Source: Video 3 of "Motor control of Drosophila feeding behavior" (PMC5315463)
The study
The authors ask which motoneurons move the proboscis, the feeding organ of adult Drosophila. They use Gal4 lines to switch small sets of neurons on or off in living, immobilised flies, film the behaviour, and map where the neurons are.

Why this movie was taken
It is part of a screen of Gal4 lines with expression in the subesophageal zone, the brain region that houses proboscis motoneurons. The line GMR18B07-Gal4 drives TrpA1, a heat-activated cation channel, so warming artificially activates the neurons; repo-Gal80 blocks expression in glia. Adult flies (2-10 days old) are mounted on a glass coverslip in a temperature-controlled chamber. This is ordinary colour video with no fluorescent marker. The temperature is printed at lower right: 22°C is the control, 29°C the activation temperature. Clips are joined in this order: side view at 22°C, side view at 29°C, top view at 29°C, side view at 22°C. The methods give recording at 25 or 50 frames/s; no clock or scale bar is stated.

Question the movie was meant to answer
Does the posture of the proboscis or any of its parts differ between control and activation temperatures, and if so, which parts and is it reversible?

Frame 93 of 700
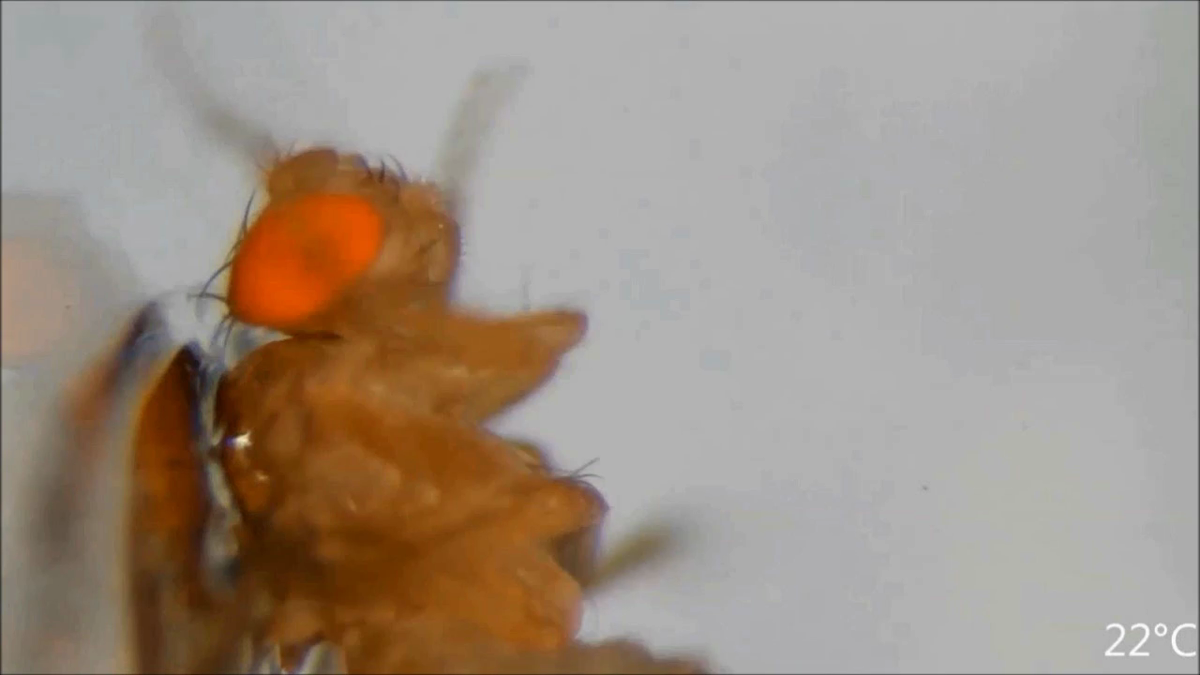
The proboscis of an adult fly is a jointed feeding organ with three main parts: the rostrum next to the head capsule, the haustellum, and the paired labella at the tip. At rest it folds up under the head. In feeding flies, taste input reaches circuits in the subesophageal zone, whose motoneurons contract separate muscles to lift the rostrum, unfold the haustellum, and extend and open the labella. Other muscles pull the parts back.

The experiment bypasses taste. GMR18B07 neurons carry TrpA1, which from other work opens only above roughly 25°C and depolarises the cell, so warming should drive whichever muscles these neurons control, directly or through downstream cells. The repo-Gal80 transgene keeps glia out of the effect.

At 22°C the channels should be mostly closed, so this is the baseline. The fly is seen from the side, head above the thorax. The rounded bulge beyond the facial bristles is probably the packed mouthparts themselves, and no rostral stalk, haustellum or labella reach out from it, which fits a retracted proboscis. The blunt projection just below the head seems to arise from the thorax and is probably a foreleg base rather than an extended proboscis. Small movements inside the packed mouthparts would be hard to see, and one frame cannot show whether the posture is held.

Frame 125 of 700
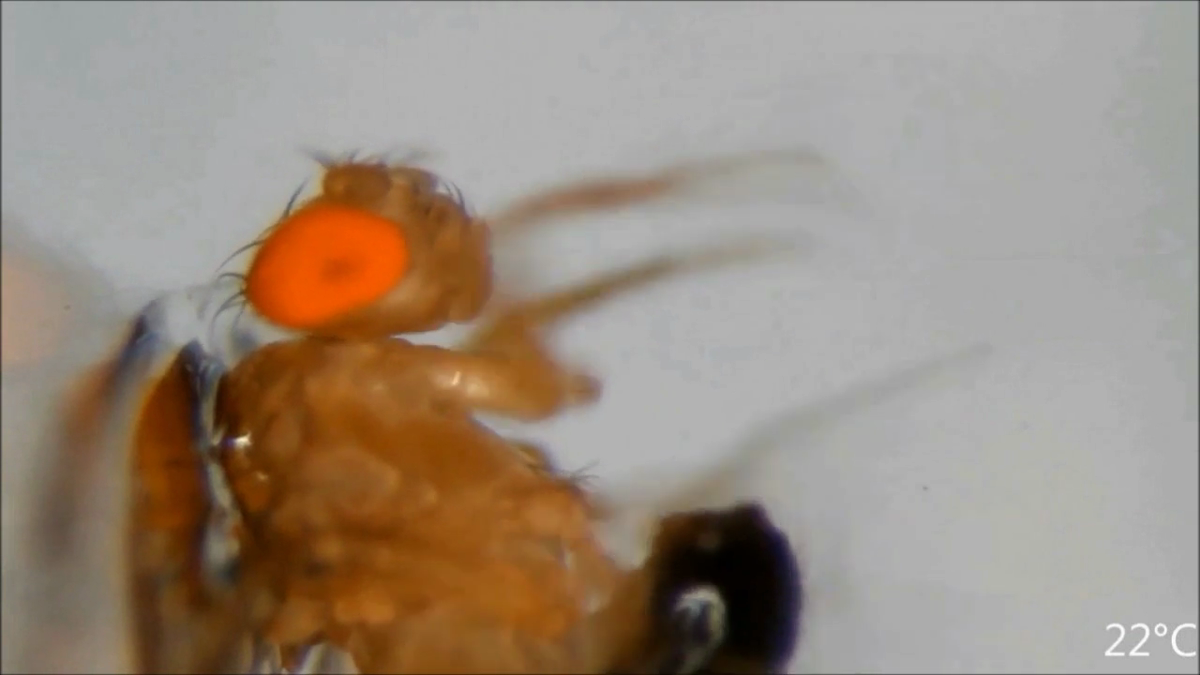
The fly is actively moving its legs and body at 22°C, yet the proboscis stays retracted. The forelegs swing up past the face, flex at the femur-tibia joint, then stretch forward, while a more posterior leg sweeps through several positions. This resembles the struggling of a restrained fly, probably driven by leg motor circuits in the thoracic nerve cord rather than by TrpA1, which should be mostly closed. A few strokes pass close to the head, but they do not show a clear grooming sequence.

Leg segments now articulate from the blunt projection below the head, supporting its identity as a foreleg coxa. Late in the interval a dark, rounded body part swings up beneath the thorax, probably the pigmented abdominal tip curling ventrally.

The head nods about 20° toward the thorax as the abdomen curls up, so neck and trunk flex together. When the forelegs clear the face, the bulge of packed mouthparts keeps its rounded outline and no haustellum or labella protrude from it. The baseline is therefore a folded proboscis in a moving animal, so limb movement at 29°C would not by itself indicate activation.

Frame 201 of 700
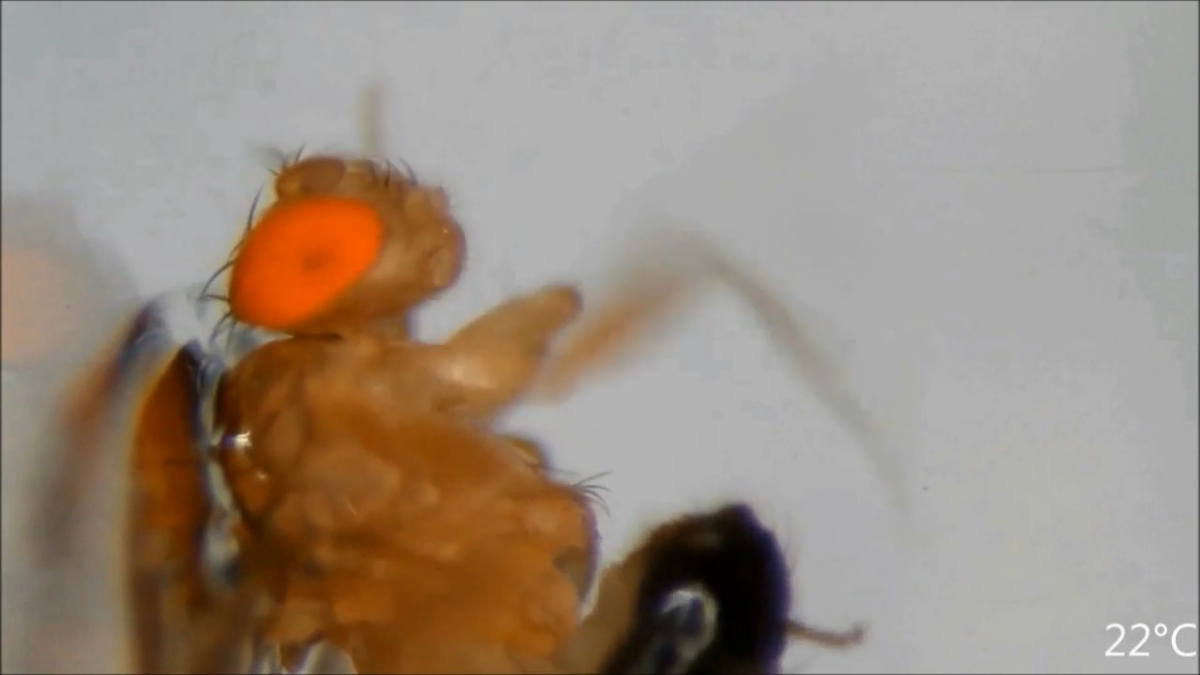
The fly keeps struggling at 22°C while its proboscis stays folded, as head and abdomen go through a full flexion and release. The head first nods a further 15° or so toward the thorax while the abdomen curls further up beneath it. Both hold there, then relax together, the head pitching back up and the abdomen partly uncurling. Neck and trunk flexors thus seem to share one struggle command.

By the end the near foreleg coxa has swung forward, opening a gap under the raised head. The packed mouthparts form only a rounded bulge beyond the facial bristles, and no haustellum or labella project into the gap, so the foreleg is not hiding an extended proboscis. Small movements within the folded mouthparts would still be missed.

The near foreleg folds up against the face, then re-extends, as flexor and extensor muscles presumably alternate. Legs, neck and abdomen thus all move without heat, probably as a whole-body response to restraint. The proboscis does not join in, so a sustained change in its posture at 29°C would be hard to attribute to struggling alone.

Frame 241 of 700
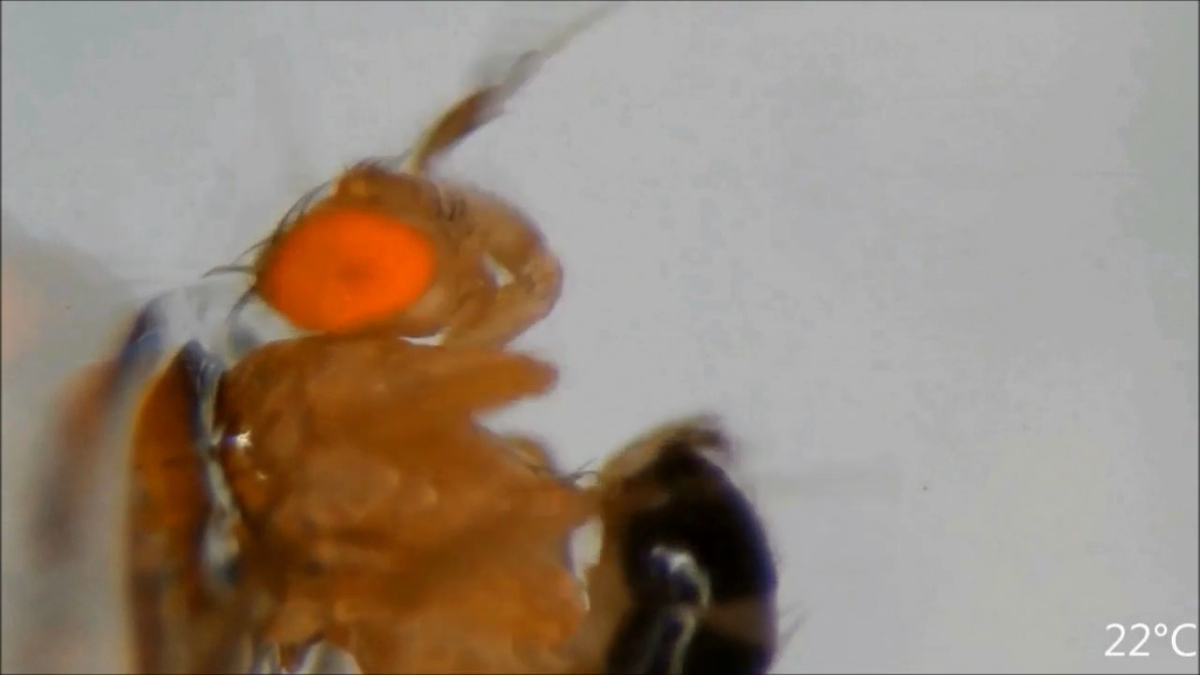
The fly is still struggling at 22°C, and its forelegs now come close enough to the mouth to imitate a proboscis movement. One foreleg flexes up across the face. A bent limb then stays against the lower face, opening only briefly late on, while a segmented leg tip projects above the head.

The bend is most likely the far foreleg's coxa-femur joint. Its lower arm runs back to the thorax, its upper arm leads up past the face toward that leg tip, and through the gap between them the packed mouthparts are still seen as a rounded bulge on the head. The same leg made a similar loop earlier in the clip and then unfolded from it. A lifted rostrum with a flexed haustellum would have a similar outline, but then the bulge should have left the face.

The near coxa drops away from the head and later swings up again. The abdomen curls further under the thorax while the head nods about 20° toward it and shifts forward, so neck and trunk flex together again. This coordinated flexion without heating is probably still restraint-driven. Extension at 29°C must therefore be traced to the head, and not merely appear in front of it.

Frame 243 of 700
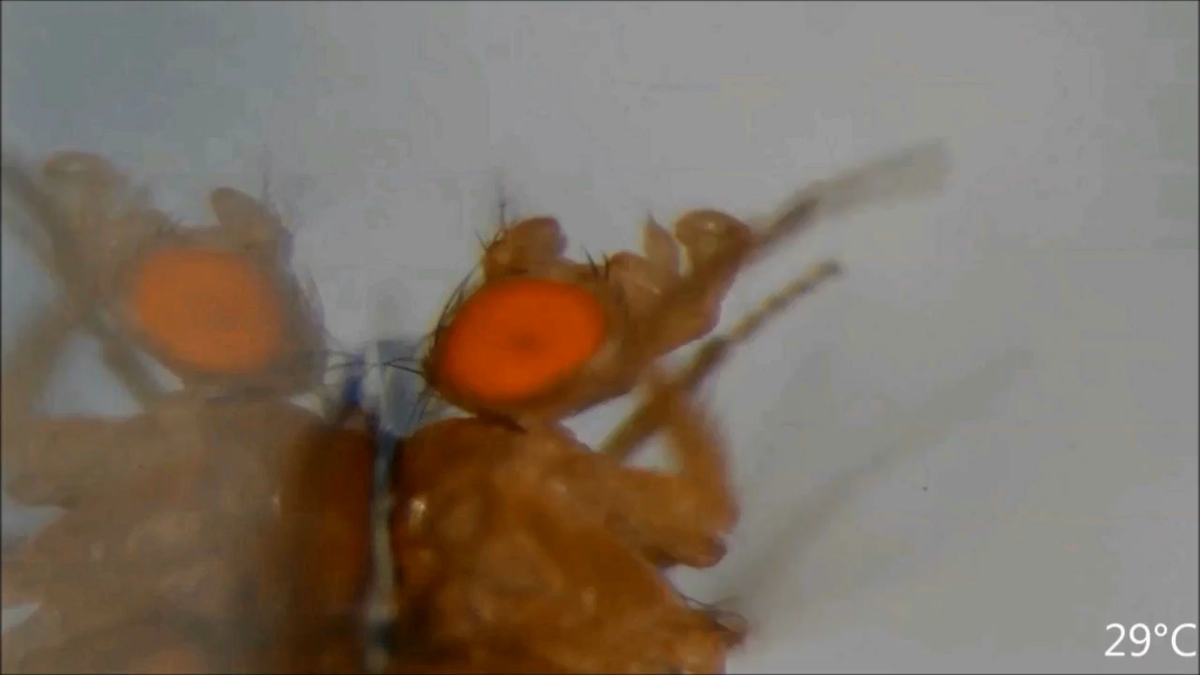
With the neurons now warmed into TrpA1's activating range, the fly's proboscis stands out from the head, unlike at baseline. The packed mouthparts no longer form a bulge on the face. A thick stalk, which I read as the lifted rostrum, leads out from beyond the facial bristles. From its end the haustellum bends forward, toward the antennal side, and carries a rounded cap, probably the labella. A pointed lobe beside it, separated by a slit, is probably a maxillary palp, which rides on the rostrum. The bend suggests that the haustellum is still partly flexed, so rostrum lifting may dominate over full extension.

A leg segment lies across the stalk and partly hides it, but the facial side of the rostrum can be followed to the head beside it, unlike the limb at 22°C. Another, segmented leg passes below the rostrum, and the folded near foreleg lies lower still.

Heat-evoked firing of GMR18B07 neurons probably drives the rostrum protractors, directly or through other neurons. The clip has just switched, so neither onset nor persistence is shown, and the second head is probably a reflection, not another responding fly.

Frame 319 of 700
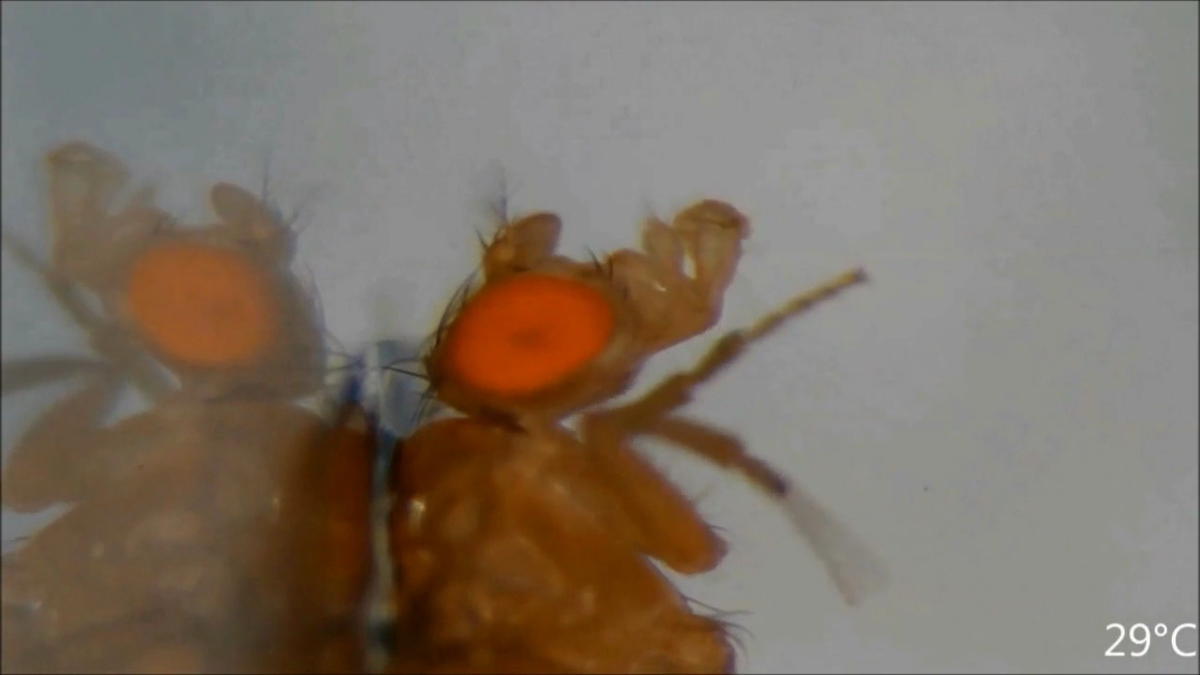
The warmed fly keeps its rostrum lifted throughout this interval, roughly 1.5-3 s if playback matches the recording rate, while its legs keep moving. Once the limbs clear the face, the rostrum is seen to leave the head directly, and the haustellum turns forward from its end by roughly 60°, carrying the labella as a cap. A gap separates the haustellum from the maxillary palp.

The forelegs fold, sweep out and cross near the mouth, yet the angle between rostrum and haustellum stays within a few degrees. A held, partial posture fits steady TrpA1 depolarisation better than struggling or a feeding rhythm. Probably the rostrum protractor, muscle 9, contracts tonically. In other work this line labels muscle-9 motoneurons among other cells, and driving muscle 9 alone lifts the rostrum and also partly opens the haustellum, which has its own extensor, muscle 4 (PMC7316511). The haustellum may thus be carried part of the way, without enough extensor drive to straighten the joint. Weakened retraction could look similar. Labellar spreading cannot be judged from the side.

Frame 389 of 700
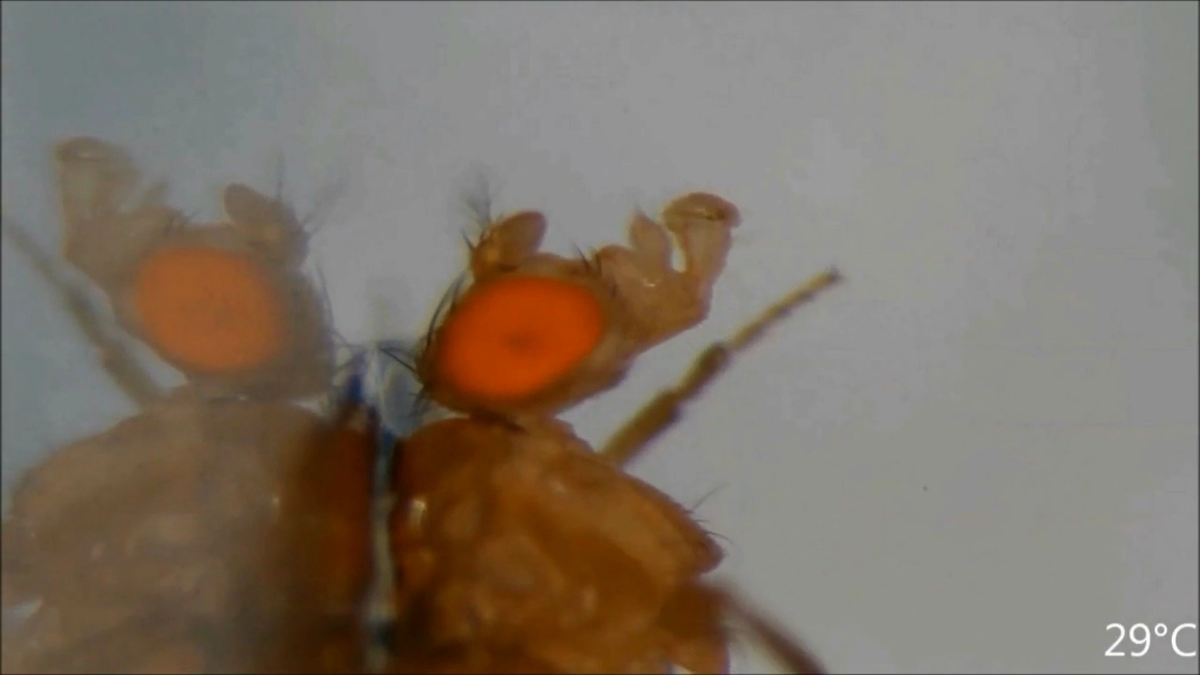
The warmed fly still holds its rostrum lifted with the haustellum bent forward, now for about 3-6 s in total if playback matches the recording rate. Meanwhile the near foreleg folds, whips outward fast enough to blur, and drops back beneath the thorax. The far foreleg stays stretched out, swinging briefly toward the rostrum and away again. A clear gap separates the legs from the rostrum for most of the interval, so they are not propping it up.

The proboscis shifts slightly only as the head does, with no visible stepwise extension, withdrawal or repeated lunging at its joints. Leg and proboscis motor output thus look uncoupled: the legs move in bouts while the rostrum stays put. This is what sustained TrpA1 depolarisation would produce, probably through tonic rostrum protractor activity without enough haustellum extensor drive to straighten that joint. Reduced retractor tone remains possible, and only the return to 22°C can test reversibility.

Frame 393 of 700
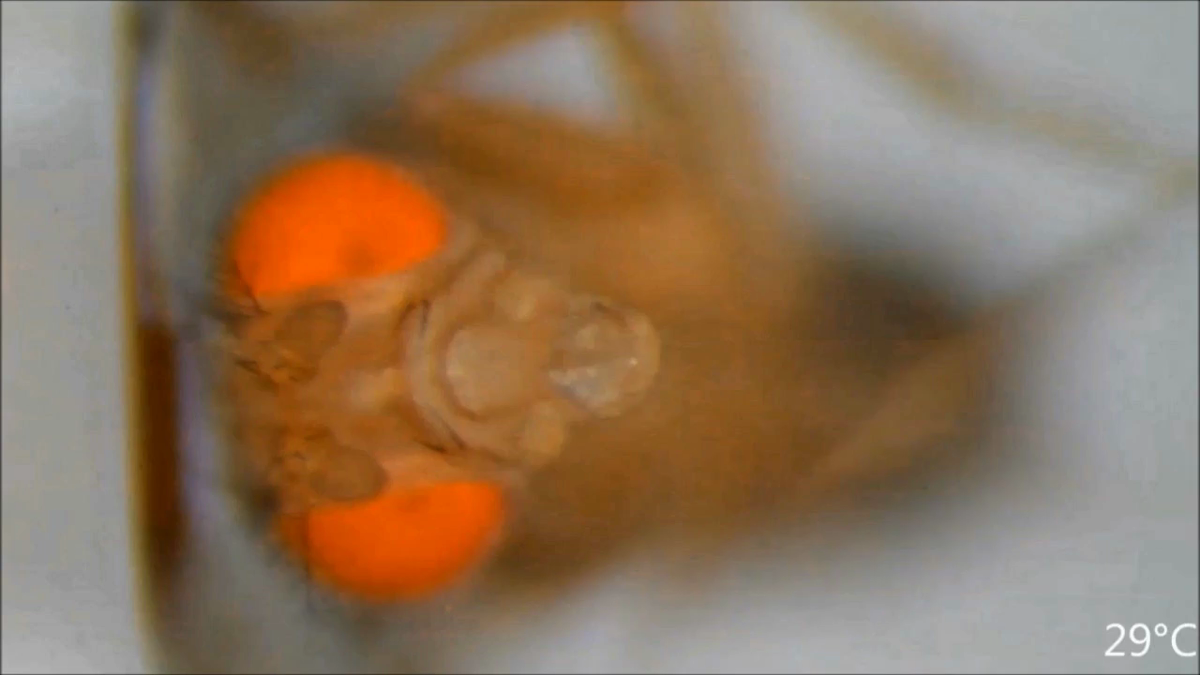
The warmed fly holds its rostrum lifted with the haustellum bent forward to the end of the side-view clip, with no partial withdrawal. The recording then cuts to a face-on view at 29°C, so the apparent change is one of viewpoint, and this may be another moment or another fly.

Below the antennae, the proboscis emerges near the midline from the arched lower rim of the face. A small lobe lies on each side, probably the maxillary palps, and a pale, rounded tip beyond them is probably the labella seen nearly end-on, as a forward-bent haustellum would present them. The roughly central position suggests that left and right muscles pull about equally, so GMR18B07 activation probably engages both sides.

The labellar lobes look close together rather than widely spread, although foreshortening makes this tentative. If so, rostrum protraction can occur without strong labellar opening, as expected if separate motoneurons control them. Two nearly identical frames cannot show whether this posture is held.

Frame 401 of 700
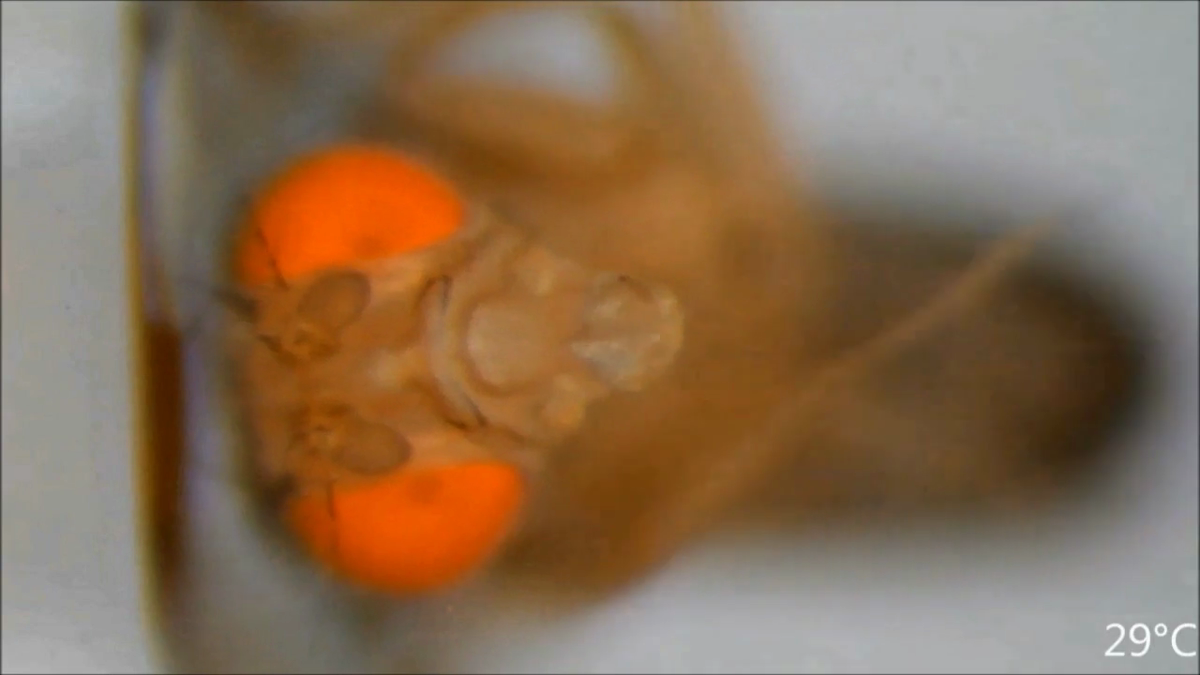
The warmed fly keeps its rostrum protracted while its legs, abdomen and neck move, so the dissociation seen from the side also holds face-on. Only a fraction of a second passes. The dark abdominal tip changes little at first, then in the last frames swings far beyond the mouthparts toward the ventral side, probably another bout of ventral curling, though depth is hard to judge here. Meanwhile a leg lying across the abdomen swings aside and back more than once and ends across it again, and the leg beside the opposite eye bends into a rounder loop. Similar movements occurred at 22°C, so they are probably restraint-driven rather than TrpA1-driven.

The head turns slightly on the neck, and the antennae, the lower rim of the face, the palps and the labella shift almost together. The proboscis is therefore carried by the head, with no clear movement at its own joints. It stays near the facial midline, which supports balanced bilateral drive, and the labellar lobes show no clear spreading. So short an interval says little about how long this posture lasts.

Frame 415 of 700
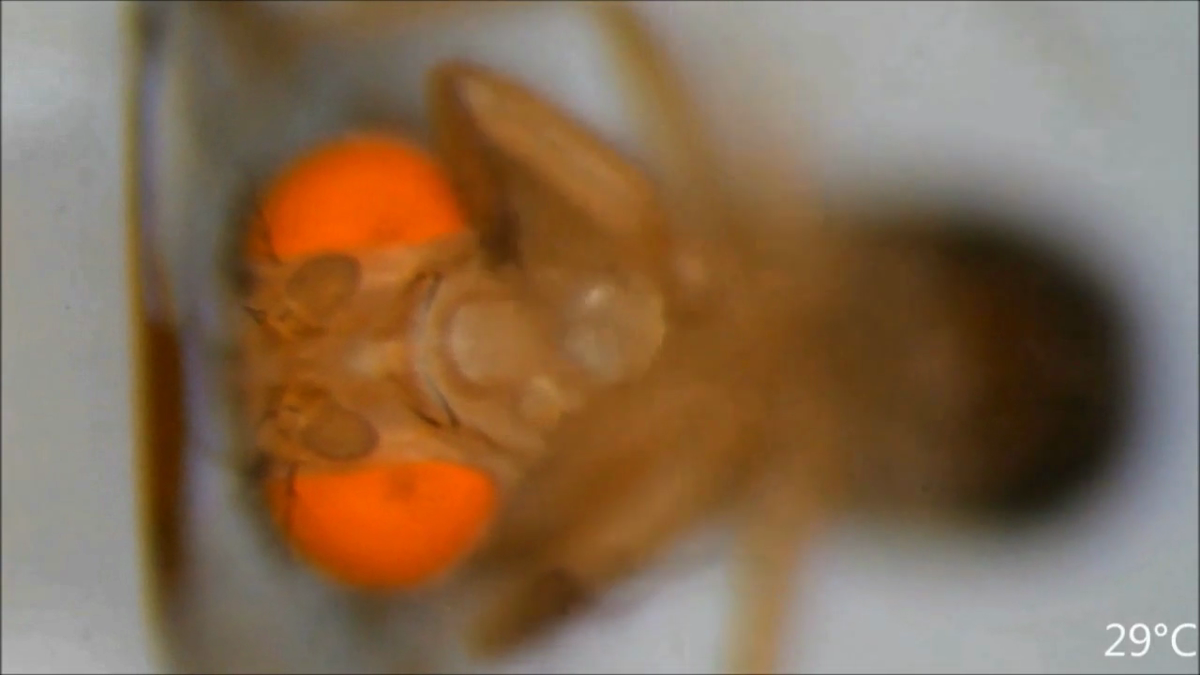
The warmed fly draws both forelegs in beside its mouth, yet the rostrum stays protracted. The leg lying across the abdomen is pulled back first and folds below one eye; the opposite foreleg then flexes sharply beside the other eye. By the end its distal part seems to cross the rostrum and hide one palp. This could be struggling or an attempt to reach the mouthparts, but no repeated grooming strokes are visible.

The abdomen first reaches slightly farther out, then shortens into a broader, blunter outline, probably because it bends along the line of sight. The head also straightens on the neck, carrying face and proboscis together, and the distance from face to labella barely changes. That fits continued tonic protractor drive that is independent of leg and trunk movement.

The labella end up looking rounder and smoother, but blur and the adjacent leg could explain this, so I would not call it labellar opening.

